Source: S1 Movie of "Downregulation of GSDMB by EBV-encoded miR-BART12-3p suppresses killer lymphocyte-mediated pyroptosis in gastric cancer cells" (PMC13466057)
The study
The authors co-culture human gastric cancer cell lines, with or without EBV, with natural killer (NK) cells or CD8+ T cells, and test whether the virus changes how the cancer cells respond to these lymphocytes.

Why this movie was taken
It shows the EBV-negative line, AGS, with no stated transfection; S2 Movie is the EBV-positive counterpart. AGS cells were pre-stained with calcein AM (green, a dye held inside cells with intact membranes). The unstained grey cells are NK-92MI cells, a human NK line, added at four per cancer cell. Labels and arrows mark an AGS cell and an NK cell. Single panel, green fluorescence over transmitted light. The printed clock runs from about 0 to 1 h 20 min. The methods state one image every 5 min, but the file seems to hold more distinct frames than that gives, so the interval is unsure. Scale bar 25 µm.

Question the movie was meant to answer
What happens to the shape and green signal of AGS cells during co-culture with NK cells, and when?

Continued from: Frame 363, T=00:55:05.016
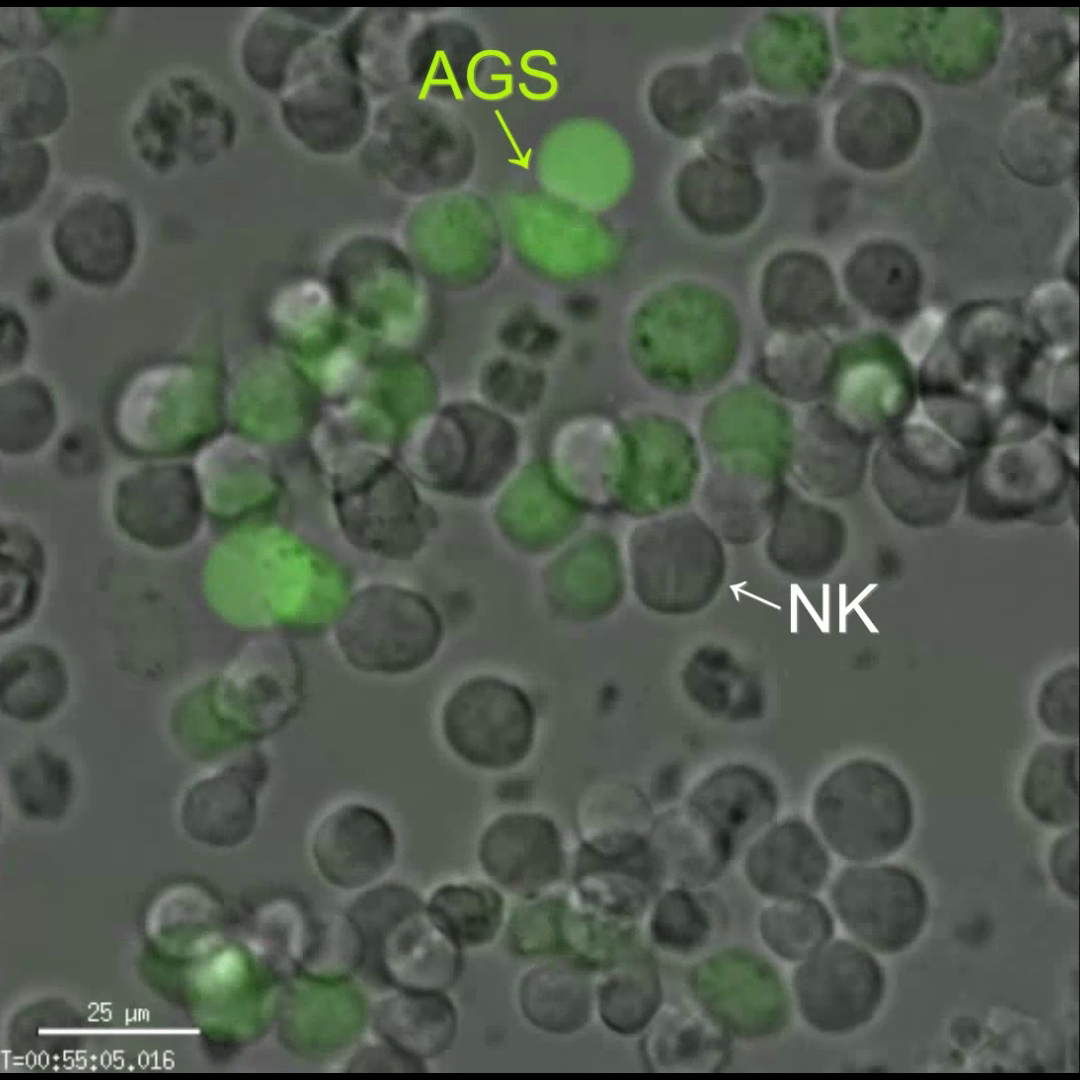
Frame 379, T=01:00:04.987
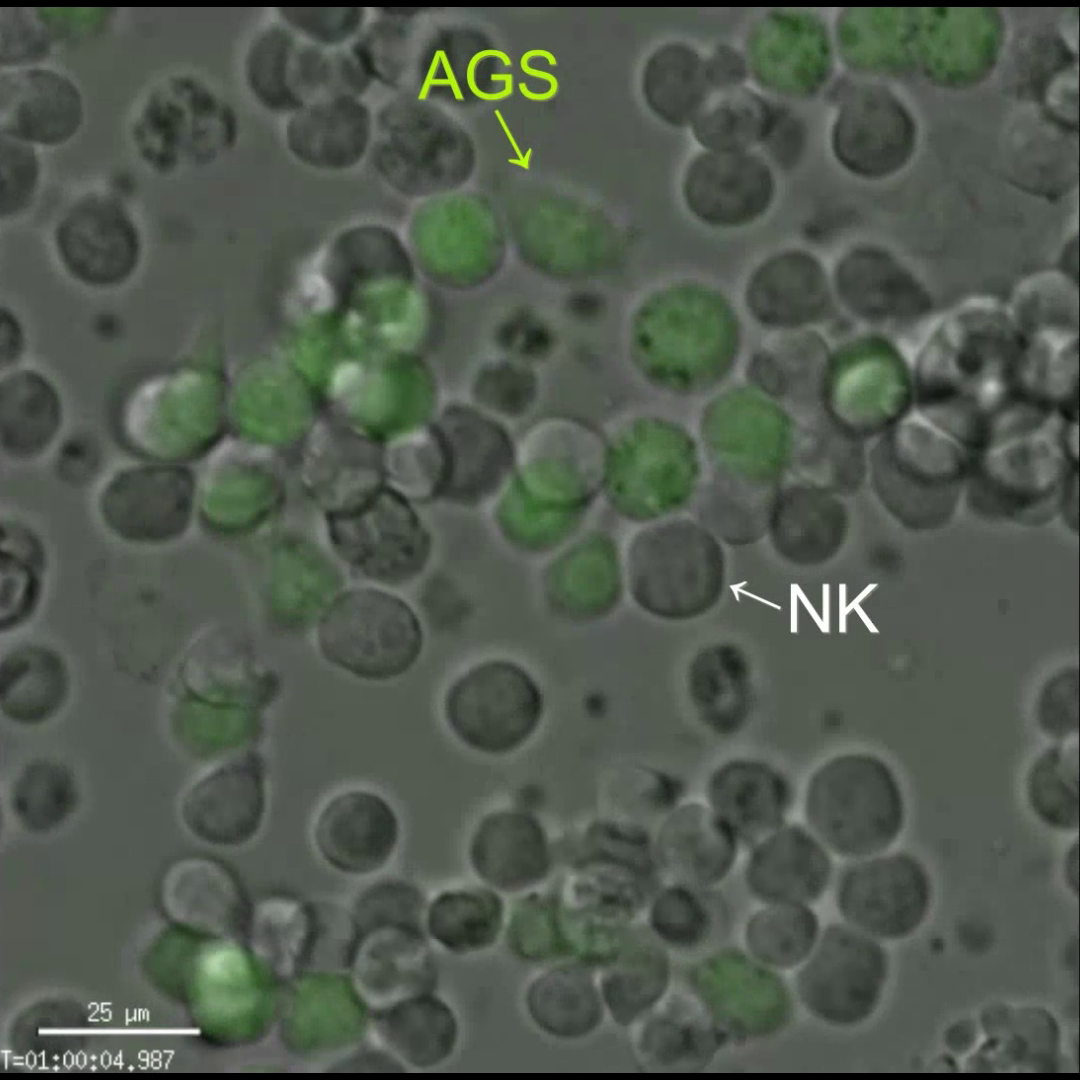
The last two clearly ballooned AGS cells have now lysed, so no AGS cell in view keeps its earlier bright calcein signal. The labelled cell loses its 14 µm sphere and most of its dye in one step, leaving a pale, fuzzy-edged body that keeps its tapered shape. The cell below the left cluster likewise loses its 16 µm balloon as its small neighbour fades in place, supporting that neighbour as the balloon's parent. Both meet the earlier prediction that body and sphere share one cytosol, which empties when the membrane tears.

The labelled cell's bud was already visible at 20 minutes, so it took about 35 to 40 minutes to go from bleb to rupture, if this was the same protrusion throughout. No NK cell clearly touches its body in any recorded image, so a lethal hit must have come between images or out of the focal plane, unless this cell died another way. Most NK cells keep smooth outlines, and some still shift. In other work, tightly packed membrane lipids protect NK cells from their own perforin (PMC8330931).

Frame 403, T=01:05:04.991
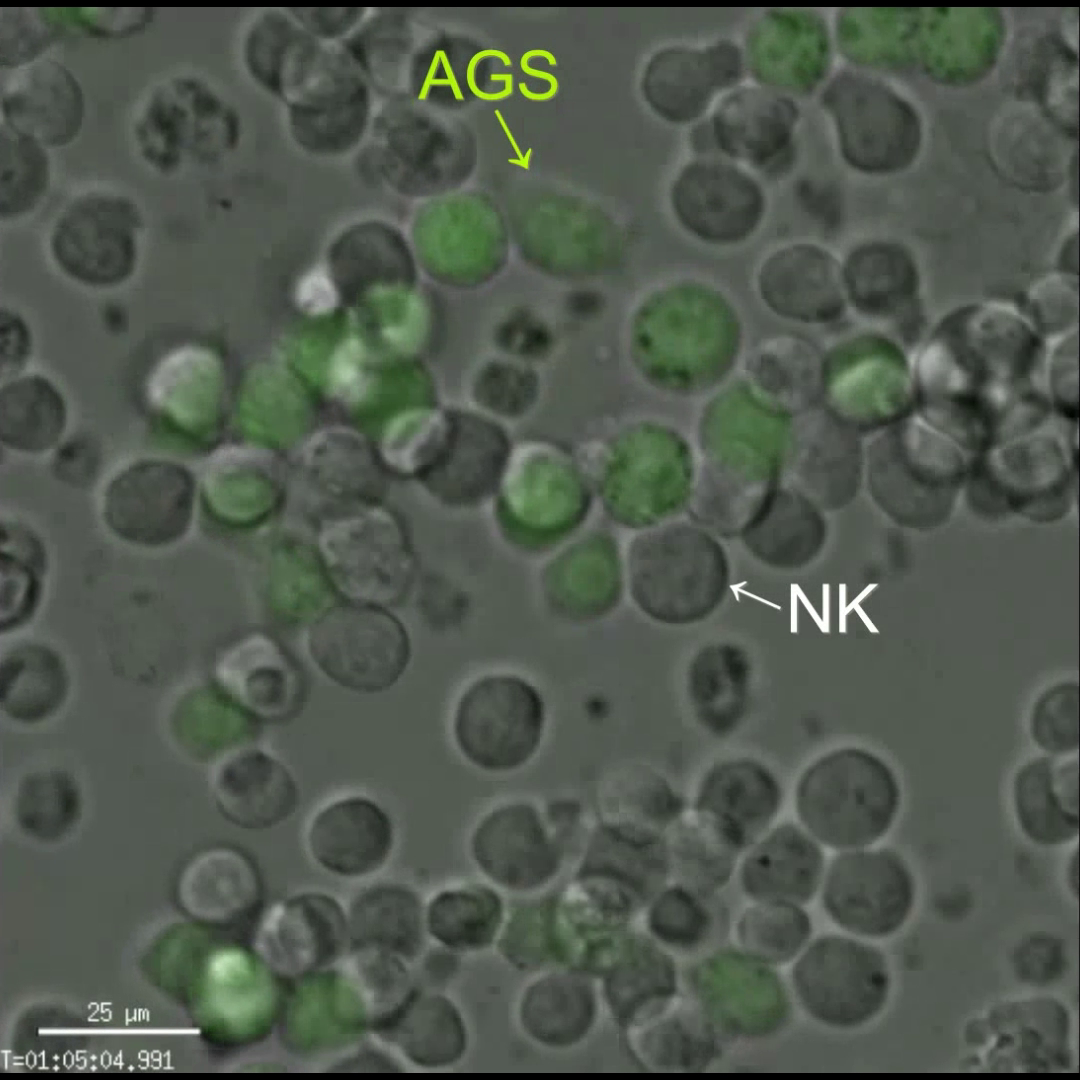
The killing phase appears to be over in this field, while the NK cells remain active. No AGS cell forms a new balloon or shows another abrupt calcein loss, and the lysed bodies, including the labelled one, keep their granular shape and faint dye. This further supports bound or compartment-trapped calcein, since an open tear should have drained free dye by now.

Several unstained, probably NK, cells change shape or position. Near the top-edge AGS bodies, one becomes pear-shaped and another lobed, as crawling lymphocytes do. One slides over the lysed body left of the labelled pair, another over the far-left body. Those bodies look brighter where overlapped, but the NK cell above probably bends the light, so this is not dye recovery.

In other work, dying targets help trigger NK detachment, freeing killers for serial attacks. Here the labelled NK cell stays beside its dead neighbour, and these contacts probably represent searching or lingering adhesion rather than fresh killing.

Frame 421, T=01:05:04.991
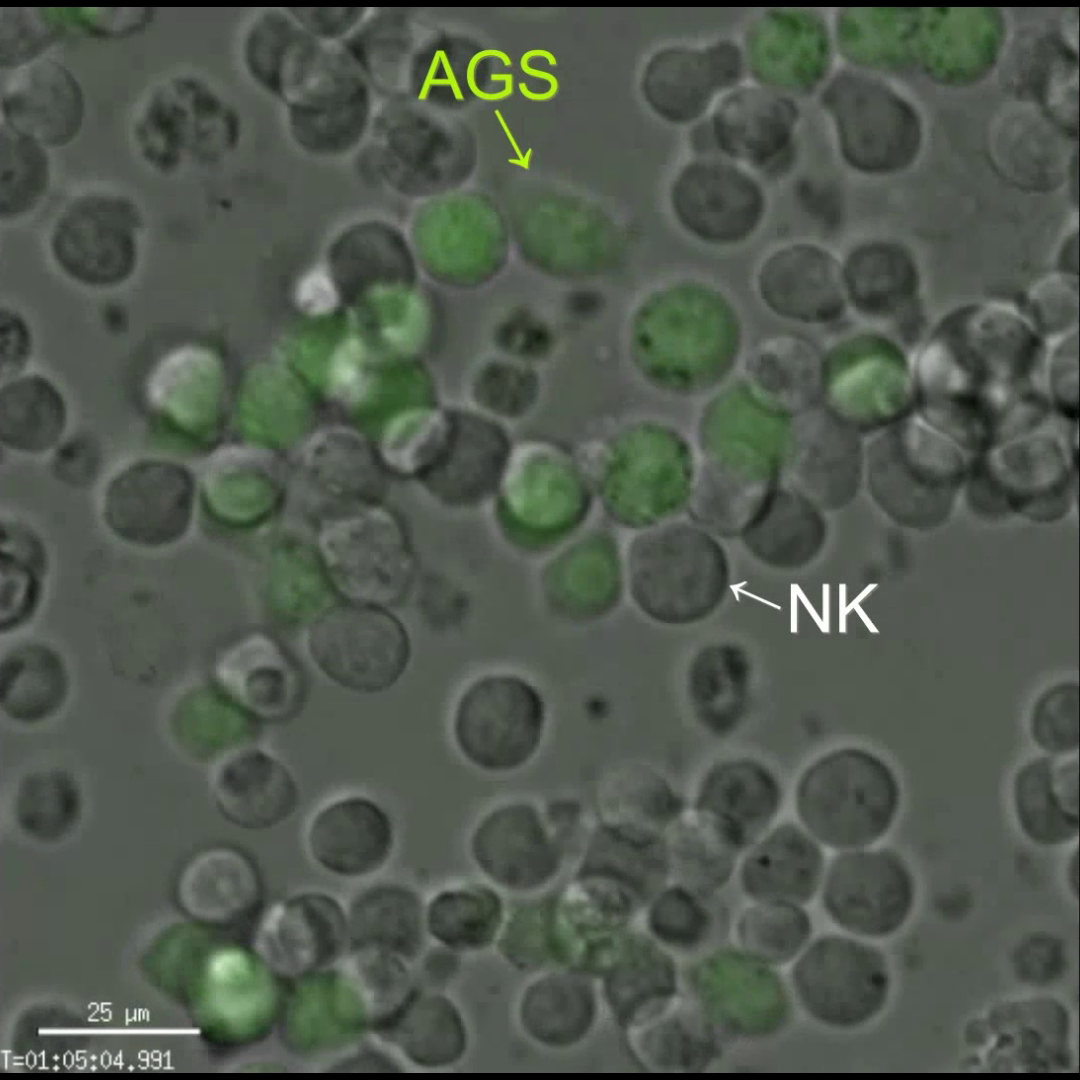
The cells have not advanced: the clock still reads 1 h 5 min 5 s, and every lysed AGS body, residual calcein signal and NK contact is unchanged, so this is the same recorded moment held on screen. The stillness does not mean that the NK cells have stopped crawling, and the steady dye adds no further support for calcein being bound or trapped inside compartments.

The field also has no AGS cells without NK cells to compare with, so the movie alone cannot prove that NK attack caused every rupture. The staggered sequence from bleb to balloon to abrupt dye loss fits perforin-driven lysis, but loose attachment or light stress could have contributed. The unstained NK cells mostly keep smooth outlines under the same illumination, although calcein-loaded cells are more sensitive to light. The study's other movies help: bright stained AGS-EBV cells persist for hours in S2 Movie, and some stained control AGS cells in S9 Movie stay bright for about two hours, so light alone is unlikely to kill this fast if exposures were similar.

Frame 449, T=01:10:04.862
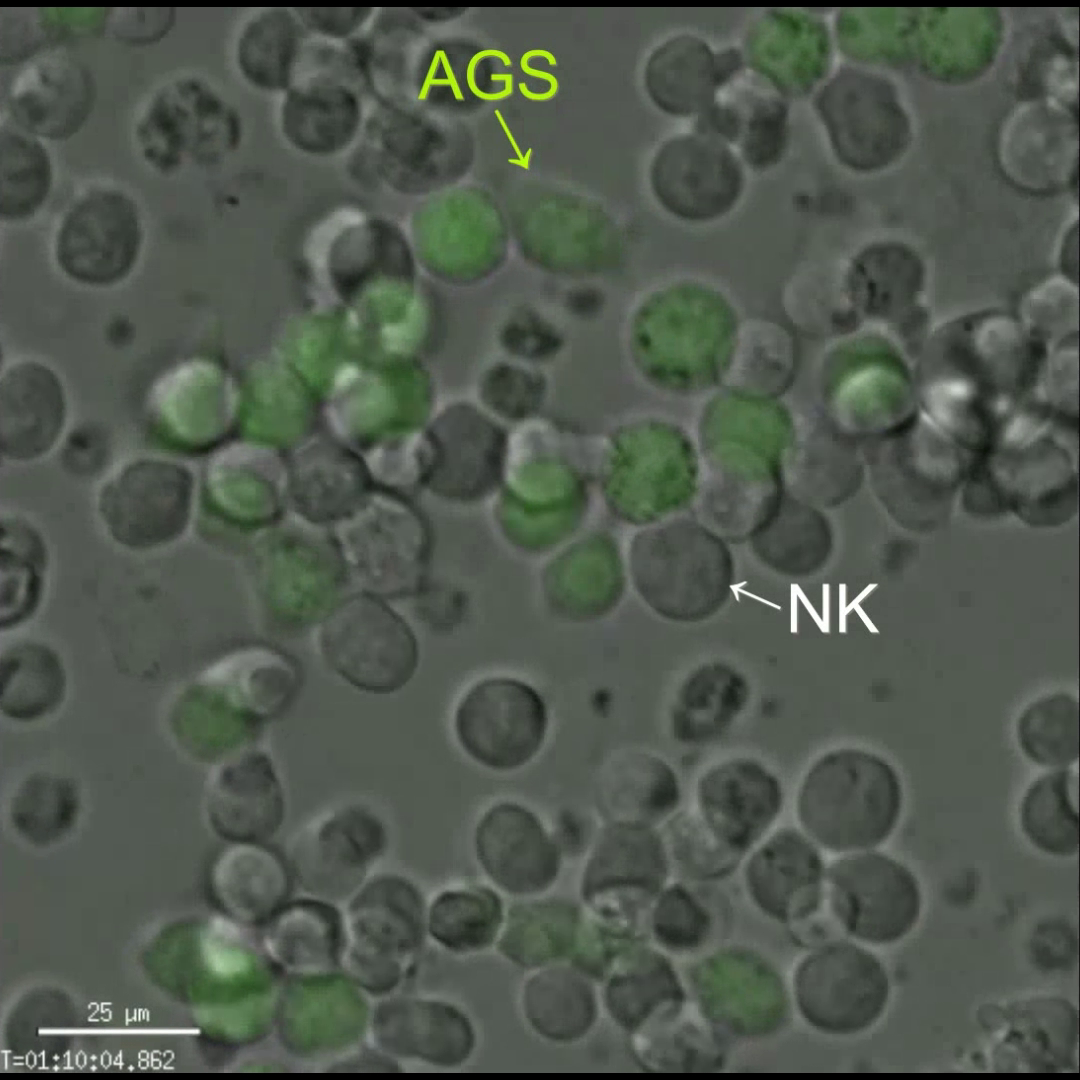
The NK cells keep crawling over a field of dead targets, and no fresh killing is visible. The AGS bodies, including the labelled one, neither balloon nor lose more dye abruptly, so their residual calcein has now been nearly steady for about ten minutes since the last ruptures, as expected if it is bound or trapped.

Several probable NK cells change shape or position: the pear-shaped one near the top edge has shortened but is still angular, one left of the central group has become angular, and the labelled one has shifted little. Over the bottom-left AGS body, the bright patch has moved toward the body's upper edge, leaving the rest evenly faint. A similar shift left of the labelled pair supports light bending by an overlying cell, not dye recovery.

Two unstained cells beside the right-hand cluster look different: one is paler, the other granular with dark inclusions. They could be injured NK cells, but movement out of focus or replacement by other cells could also explain this.

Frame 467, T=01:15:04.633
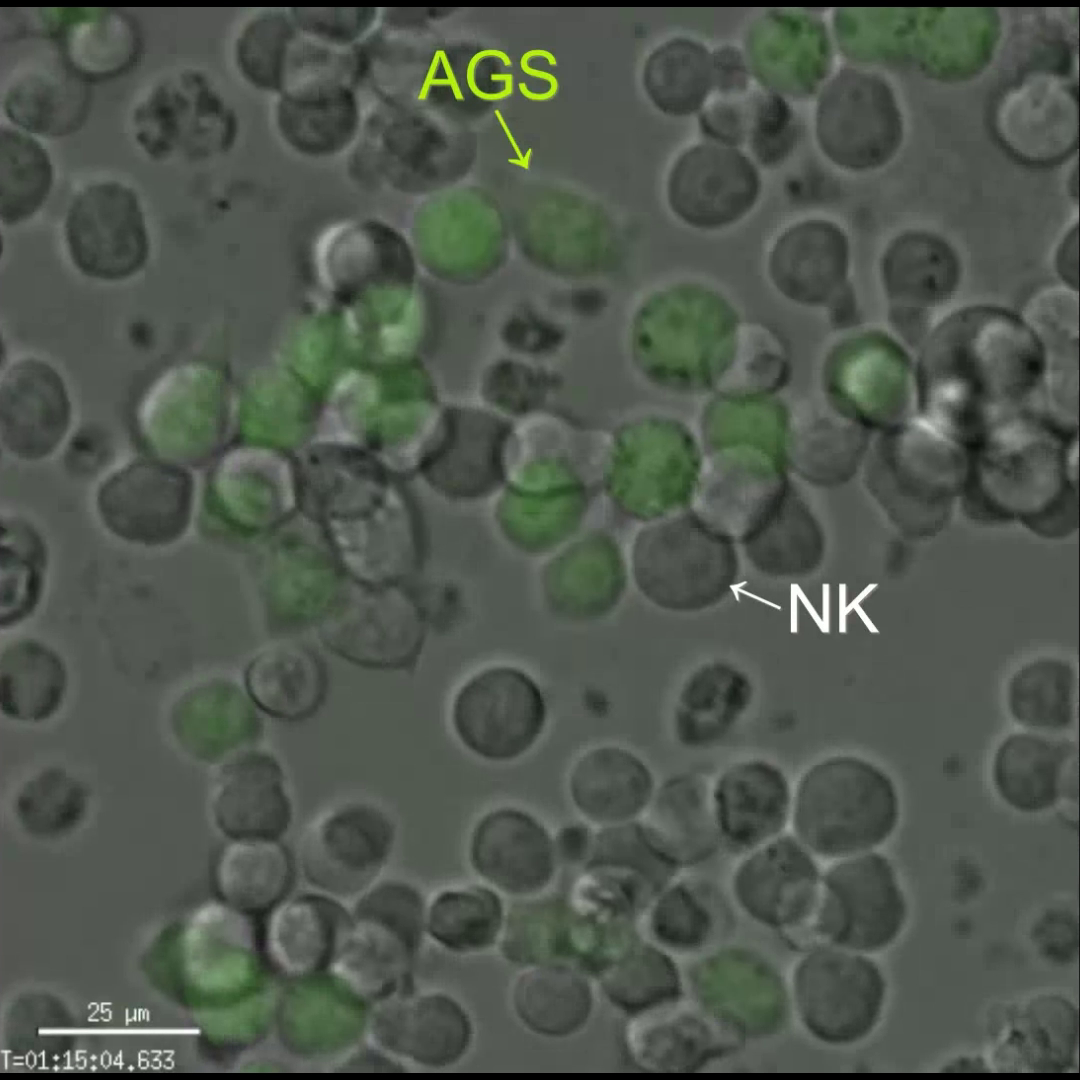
The NK cells remain motile among AGS targets that have already lysed, and no new killing is visible. The AGS bodies, including the labelled one, keep their shape and faint dye, 15 minutes after the last ruptures.

The two unstained cells beside the right-hand cluster that raised the question of injury now look healthier: the pale one has a sharp, round outline, and the granular one is smooth with only a few dark spots. If they are the same cells, focus probably misled the earlier reading. Each has a short stalk toward the AGS body below, which could be a uropod, the trailing, adhesive tail of a crawling lymphocyte, or debris.

Below the left cluster, an unstained cell slides off an AGS body, which stays evenly faint, so contact is reversible and left no visible dye change. Other NK cells near that cluster have become elongated or pointed, while the labelled one barely moves. With no intact stained AGS cell in view, this motility probably reflects searching or lingering adhesion.

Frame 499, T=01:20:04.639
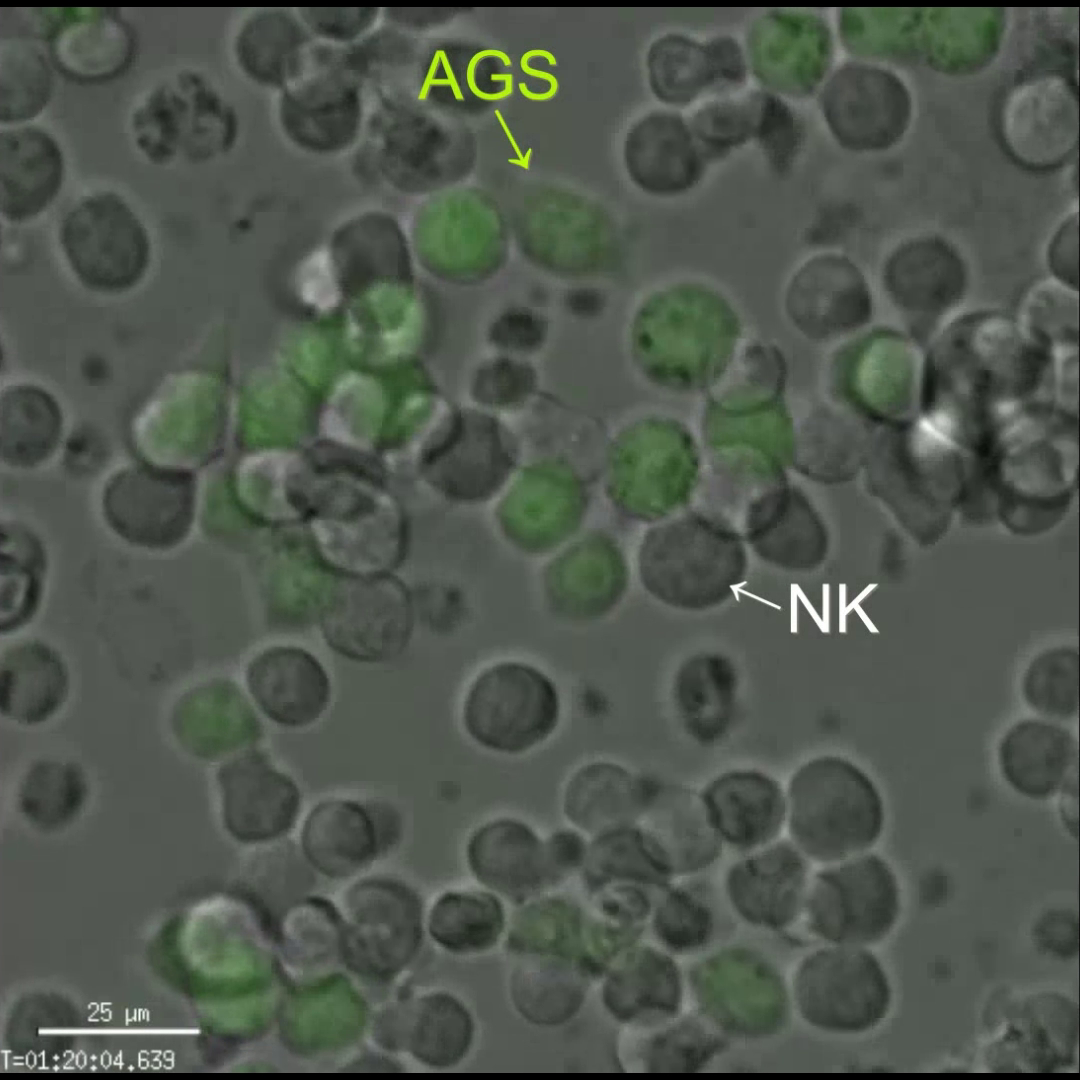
The NK cells are still crawling among lysed AGS targets at the end of the recording, with no new ballooning or abrupt dye loss. One near the top has moved about 9 µm in five minutes, the pointed cell below the left cluster has rounded up, and another beside the right-hand cluster has drawn out to a tip. In the centre, an unstained cell has slid or flattened off an AGS body, which is again evenly faint, so its bright patch was bent light. The two stalks near the right-hand cluster are now hidden or shortened, which fits uropods but does not rule out debris.

Over the whole movie, stained AGS cells blebbed from about 10 minutes, ballooned, and lost most of their calcein between roughly 25 and 60 minutes. That order suggests lytic death, probably NK-driven; comparison with S2 Movie should show whether EBV-positive cells follow the same course.

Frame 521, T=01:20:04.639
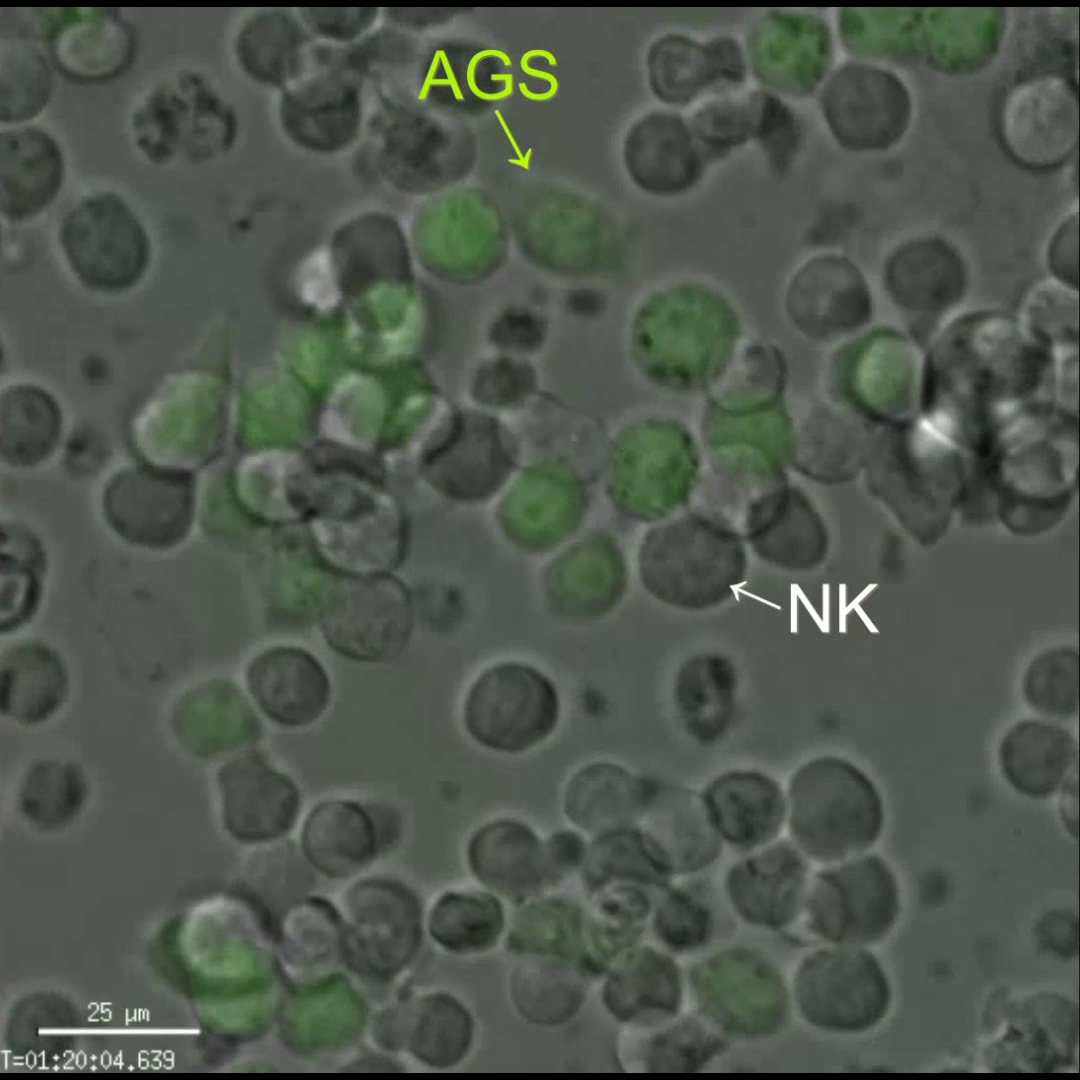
The cells have not advanced: the clock still reads 1 h 20 min 5 s, and every lysed AGS body, residual calcein signal and NK contact is unchanged, so the movie ends on a held image. The NK cells have therefore not stopped crawling, and the steady dye is not further evidence that the remaining calcein is bound or trapped.

The final state answers the movie's question for shape and dye, but not for mechanism. Granular AGS bodies with little calcein show that membranes failed, yet perforin pores, gasdermin pores and lysis following caspase activation could all leave similar remains. In S2 Movie, bright stained AGS-EBV cells are about as plentiful after 80 minutes as at the start, with no comparable wave of ballooning. In S6 Movie, AGS-EBV cells made to express gasdermin B isoform 3 do balloon and then dim. That makes gasdermin B a good candidate here, although this movie does not report it. Gasdermin-B-deficient AGS cells, a caspase reporter and perforin-deficient NK cells would help separate the routes.

